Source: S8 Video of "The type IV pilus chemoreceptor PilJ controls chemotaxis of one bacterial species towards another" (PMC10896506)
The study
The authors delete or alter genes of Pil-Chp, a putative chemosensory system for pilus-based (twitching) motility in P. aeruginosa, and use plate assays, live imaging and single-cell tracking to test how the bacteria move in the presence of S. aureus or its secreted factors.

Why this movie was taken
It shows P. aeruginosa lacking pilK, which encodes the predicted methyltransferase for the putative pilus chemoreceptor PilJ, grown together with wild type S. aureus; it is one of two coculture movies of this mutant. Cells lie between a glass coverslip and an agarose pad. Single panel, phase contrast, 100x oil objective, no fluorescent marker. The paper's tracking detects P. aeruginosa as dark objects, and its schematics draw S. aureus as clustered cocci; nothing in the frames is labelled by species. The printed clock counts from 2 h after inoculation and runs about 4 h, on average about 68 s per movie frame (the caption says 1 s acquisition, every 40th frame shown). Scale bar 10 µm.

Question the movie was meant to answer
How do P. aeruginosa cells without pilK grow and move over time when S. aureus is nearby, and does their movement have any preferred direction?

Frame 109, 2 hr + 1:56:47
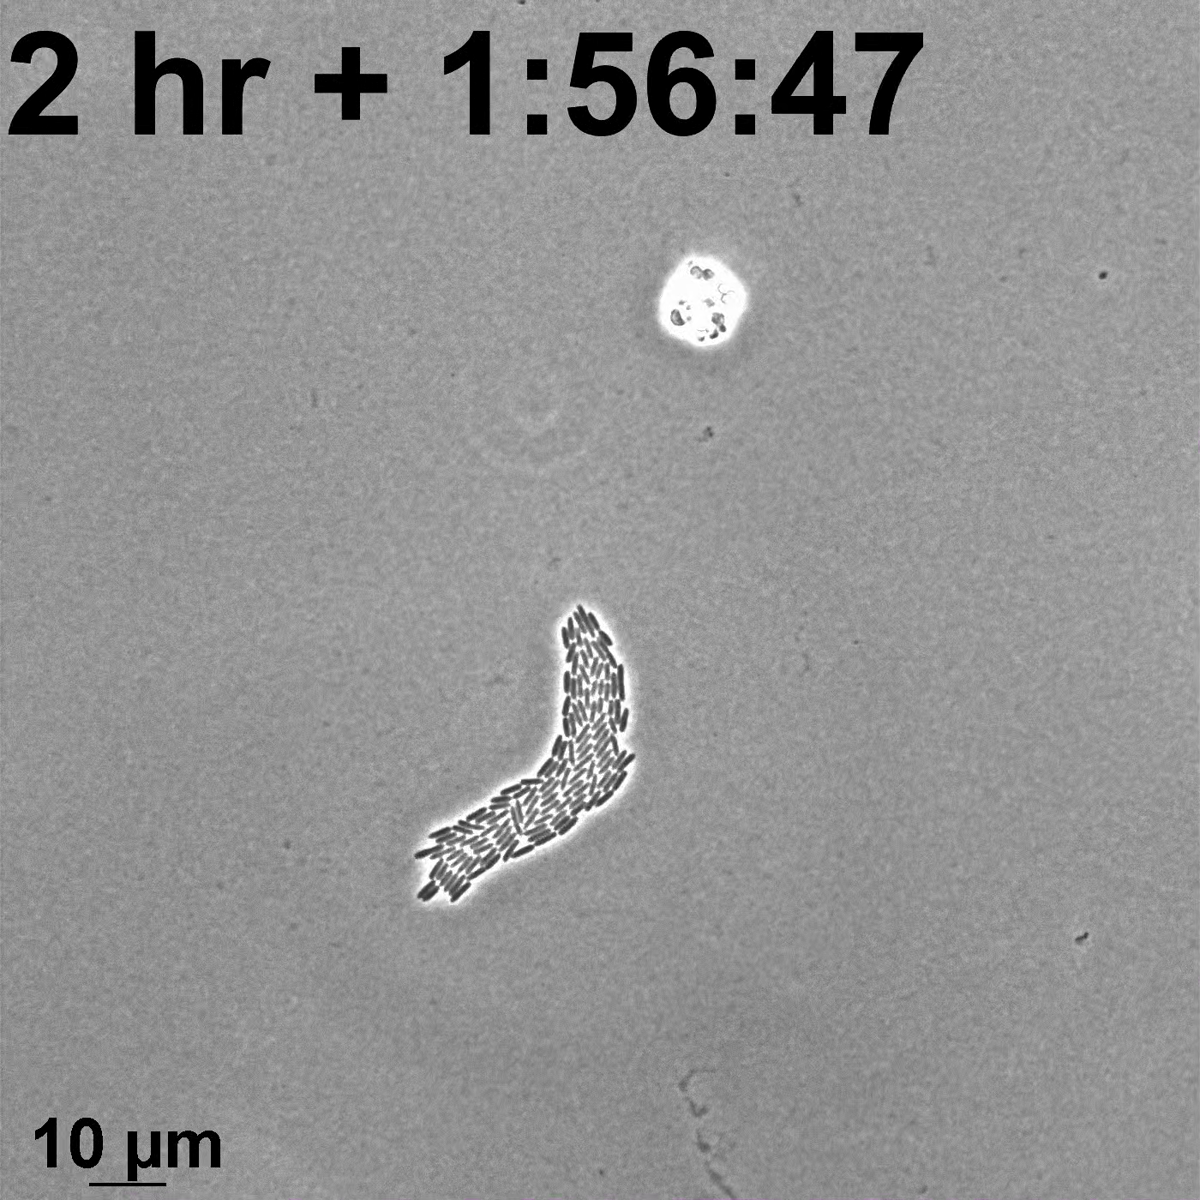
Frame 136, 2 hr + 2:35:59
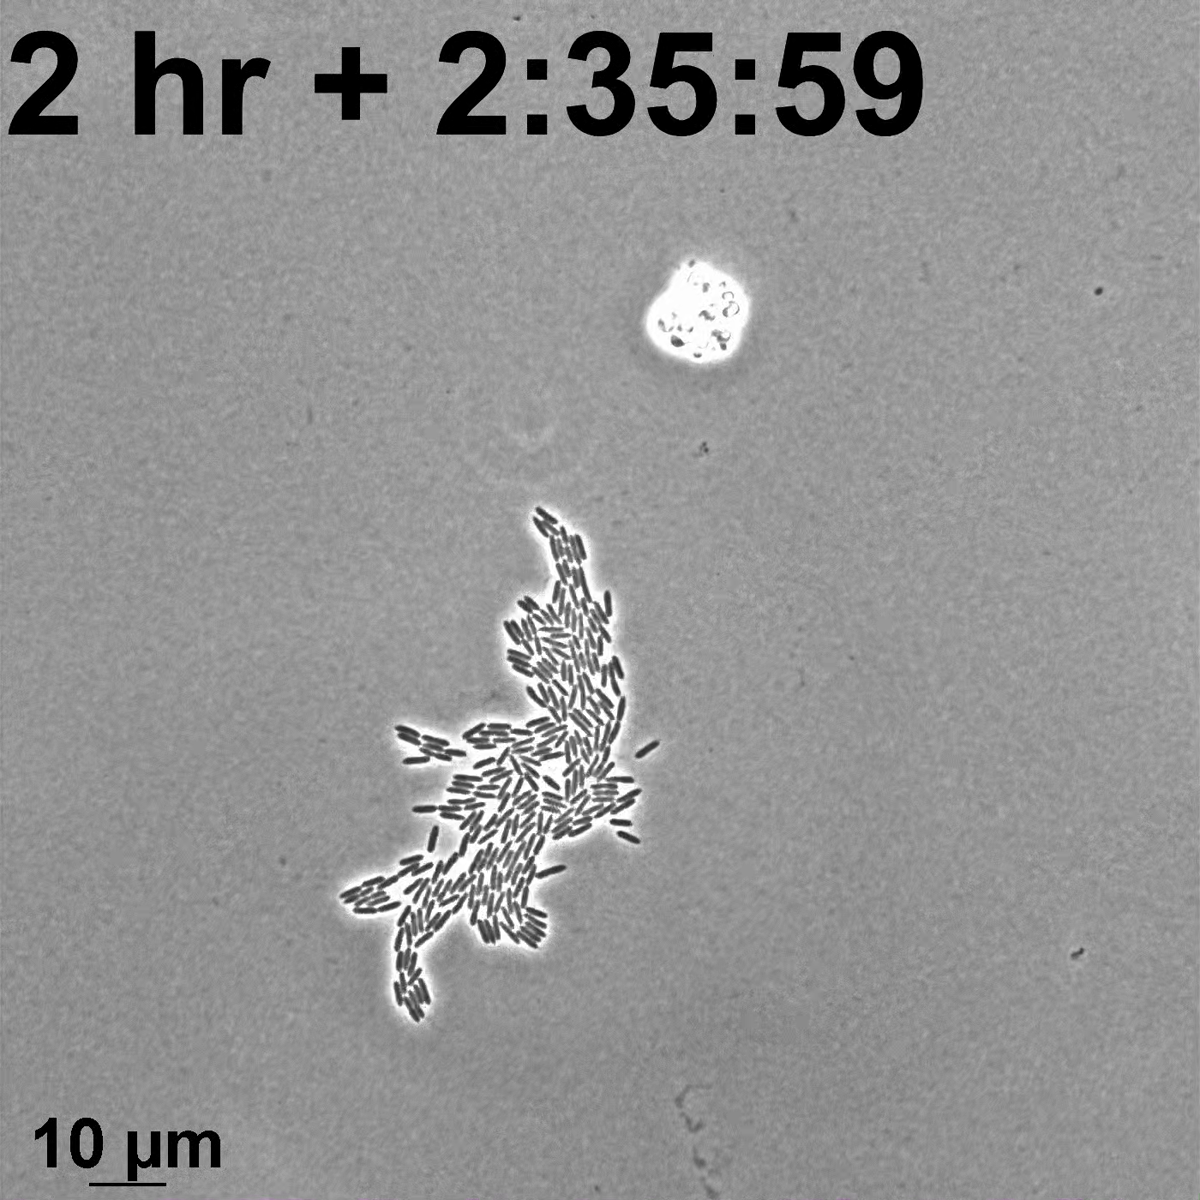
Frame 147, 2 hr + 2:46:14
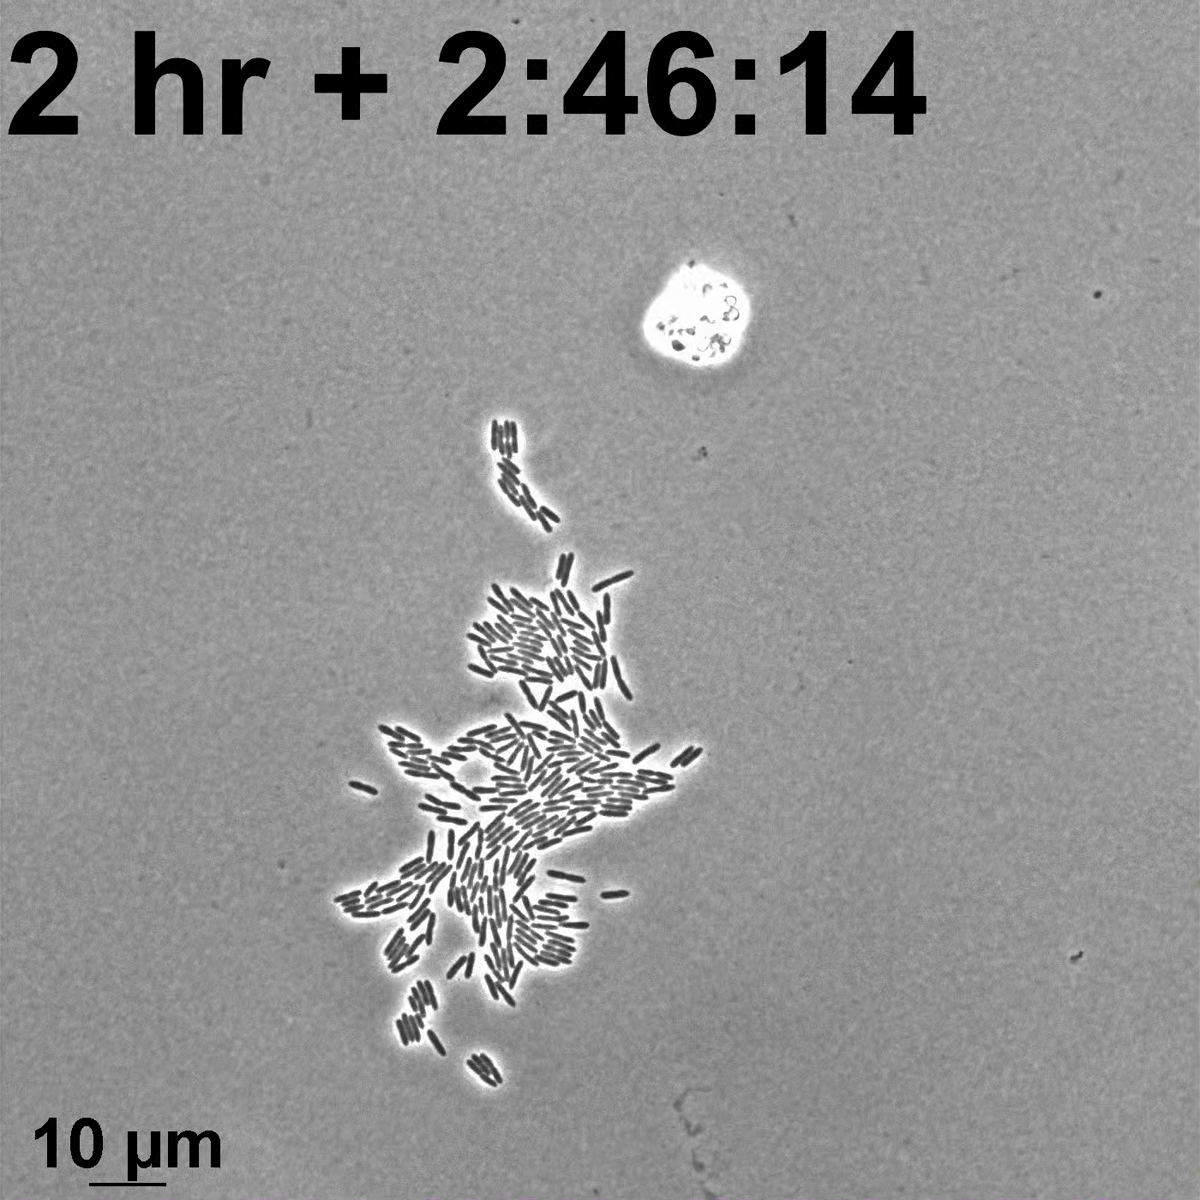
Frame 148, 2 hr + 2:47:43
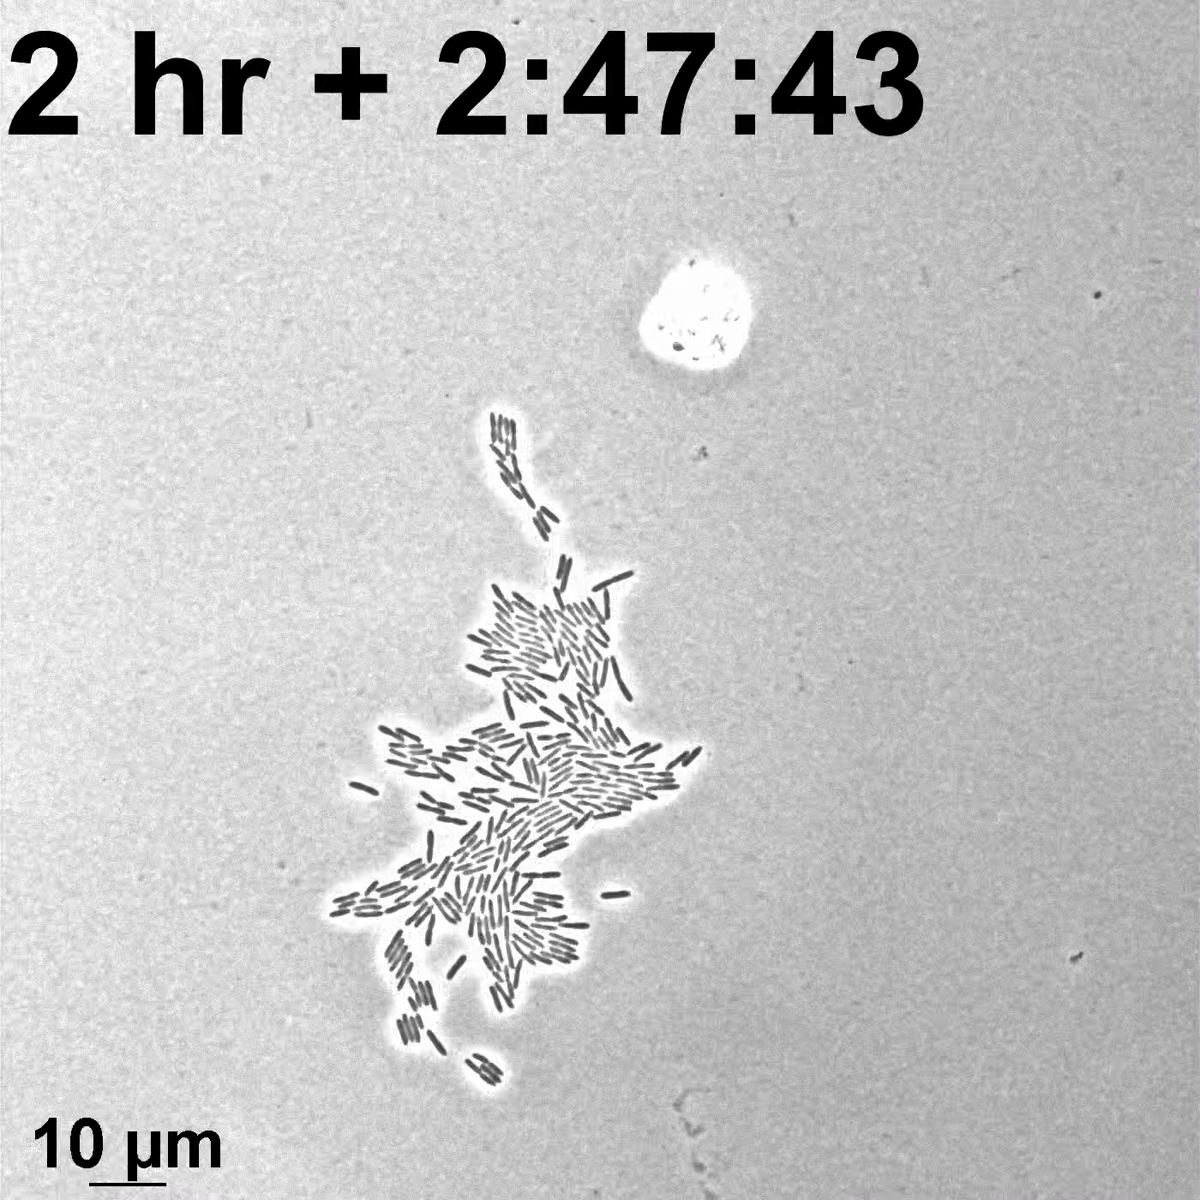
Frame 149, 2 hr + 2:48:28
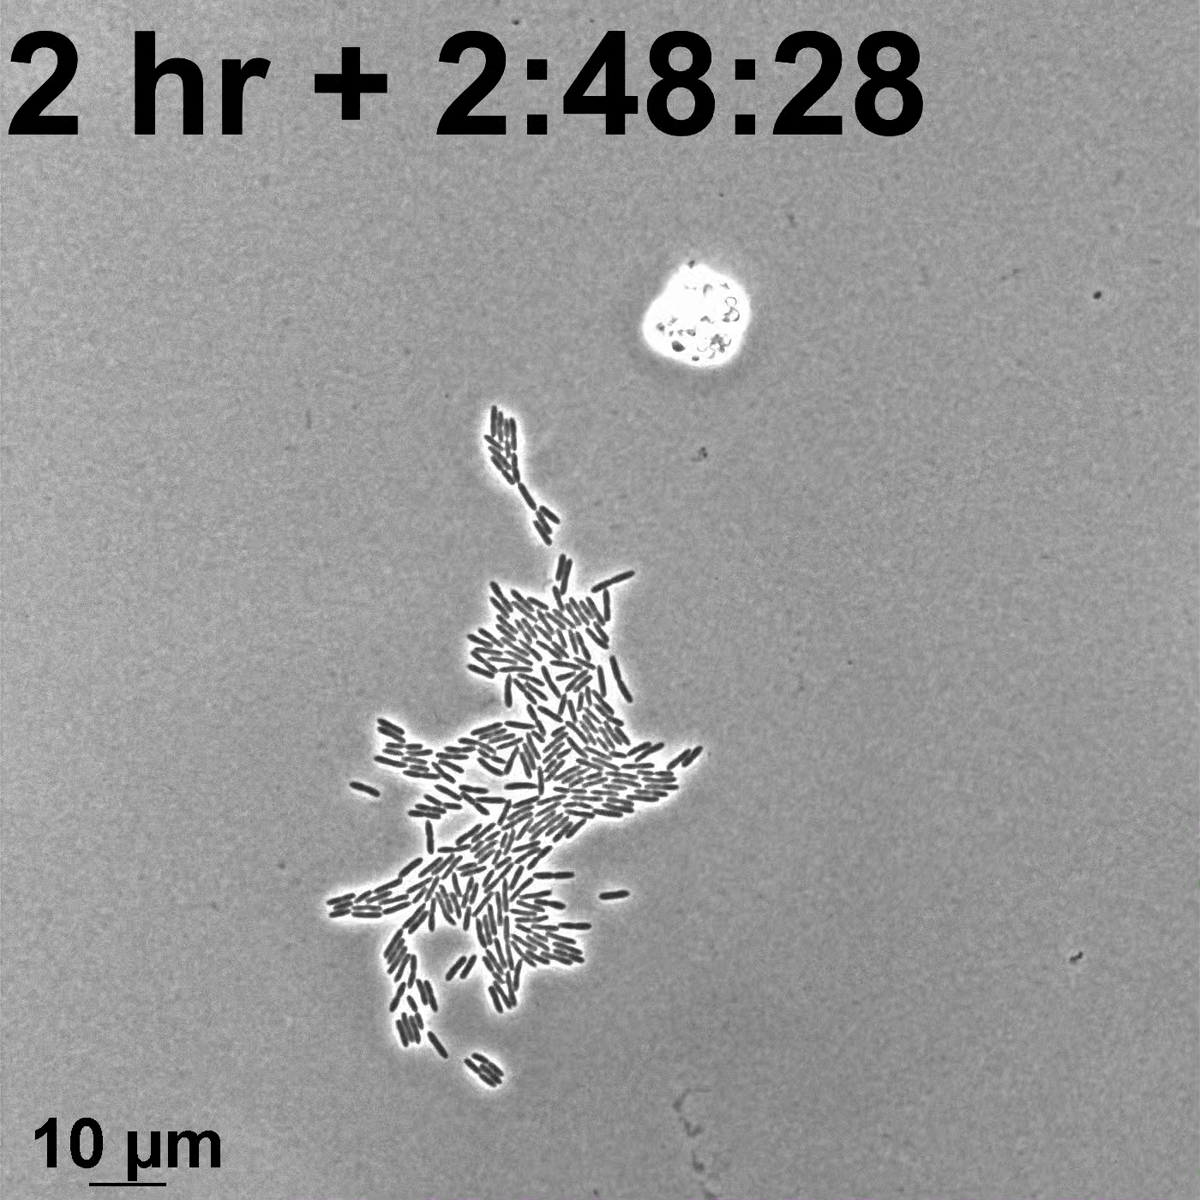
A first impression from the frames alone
Late, nearly colony-wide switch from cohesive growth to twitching dispersal. Frames: the pilK mutant stays a tightly packed bundle for more than two hours. Between about 2:15 and 2:34 it frays on both flanks and at both ends, and a raft then crosses open ground. Known: type IV pili power twitching, and Pil-Chp also influences cAMP and piliation. Inference: loosening at many sites within minutes looks like a shared change of state, such as a density, surface-sensing, cAMP or adhesin threshold. Gradual S. aureus attraction would not predict it, because the sides facing away loosen as well. A diffusible S. aureus signal could still bathe the whole colony, so it is not excluded as a trigger.

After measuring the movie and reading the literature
Mutant colony loosens late, on all sides
One tightly packed colony of a Pseudomonas mutant frays on every side about 4.2 hours after plating, its edge cells speeding up in all five regions measured while its outline loosens over tens of minutes, and the source paper already describes this late dispersal in all directions.

What could not be tested comes first. Only one dispersing pilK colony was measured; the two other dispersing pilK movies were beyond the limit of five. Pili, adhesion and cAMP are not visible here, so cause is untested.

The event is real. For two hours the colony is a compact bent bundle; then cells splay at the elbow, flanks and tips, and groups leave. Outline roughness is flat, bends upward at about 125-130 minutes on the clock, and a bend fits better than a step in all four time windows. Cell motion tells a less simple story. It rises slowly from about one hour, yet nearly doubles between 127 and 131 minutes, where a local step fits better than a line. This counts against my first reading of a purely gradual change and partly favours the first reader. The increase appears in five of five sectors, at the edge but not in the core. Visible fraying is less synchronous: with one threshold for all sectors it spans roughly 20-25 minutes, and the exact order depends on the threshold; the tip facing S. aureus is late. Gaps of about three minutes at the key frames limit how sharp any step can be said to be.

Growth alone is an unlikely cause. At 520-650 square micrometres this colony moved more than three of three non-dispersing colonies (0.150 against 0.028-0.077), though with few frame pairs, and below 320 square micrometres it was not distinct. One compact colony later reached 0.107 without dispersing, so motion at that level is not sufficient.

A threshold in size or age shared by all pilK colonies is contradicted by two of two intact pilK controls, which grew larger and older without fraying. A dish-specific threshold, or a diffusible S. aureus signal acting without direction, remains possible. cAMP in this mutant is flat in the paper, but motile and non-motile colonies were not separated.

The paper already reports the main finding: motile pilK cells disperse later than chpB and earlier than wild type, radially, wherever S. aureus is, with behaviour varying by dish. The nearest other paper opened, on wild type, shows the raft-to-single-cell change biased towards S. aureus. Left as new is a time course within one colony, of modest interest until repeated. Timing edge motion and fraying in many dishes, with pilus labelling, would test it.

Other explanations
1. Shared change of state across the colony within minutes (first reader; about 0.25). For: motion step at 128 min, rise in 5 of 5 sectors. Against: earlier slow rise and continued rise, no core increase, outline ramps and sectors fray over about 20-25 min at common thresholds +4/+5. A single size or age threshold for all ΔpilK colonies is contradicted by 2 of 2 intact ΔpilK controls: S5 reached about 2656 µm2 at 6 h, S7 about 979 µm2 at 5.4 h, both undispersed, against about 500 µm2 and 4.2 h here. A threshold differing by dish remains possible.
2. cAMP threshold (about 0.05). ΔpilK reporter flat and near wild type, mono- and coculture; population means, motile and non-motile colonies not separated, so not excluded.
3. Attraction to S. aureus as direction cue (about 0.05). Against: all 5 sectors loosen, facing tip late; authors report outward motion wherever S. aureus is.
4. Diffusible S. aureus factor as non-directional trigger (about 0.15). For: wild-type raft-to-single-cell change. Not necessary for the class: the paper reports hypermotile ΔpilK in monoculture. Untested here.
5. Growth pressure or buckling at the bend (about 0.15 as a contributor to where fraying starts). For: elbow early. Against as sole cause: a check.
6. Artefact (under 0.03): uneven clock alters pace only.
Rivals 1, 4 and 5 can act together.

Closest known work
PMC10896506 (source, opened): nearest; same mutant and event, with timing rank and radial spread. Left as new: only the time course within one colony.
PMC6910820 (opened in passages): wild type raft then single cells near 4.5 h in coculture; same kind of transition, but biased to S. aureus.
PMC10259483 (opened in passages): rigidity sets dense versus spread wild-type microcolonies through twitching; different setup.
PMC12632253 (review, opened in passages): PilK role; no colony kinetics in passages seen.
PMC5385500 (abstract only): pilus activity rises progressively after surface arrival; a lead only.

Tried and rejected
My first reading, a purely gradual rise, was narrowed: the outline ramps but motion has a local step. My first order of fraying was partly a threshold effect. Also rejected: jump in envelope growth (doubling 36 then 26-31 min), growth alone, universal size or age threshold, drift. Checks returned nothing. A check kept some debris and mixed gaps; only its areas are used, approximately.

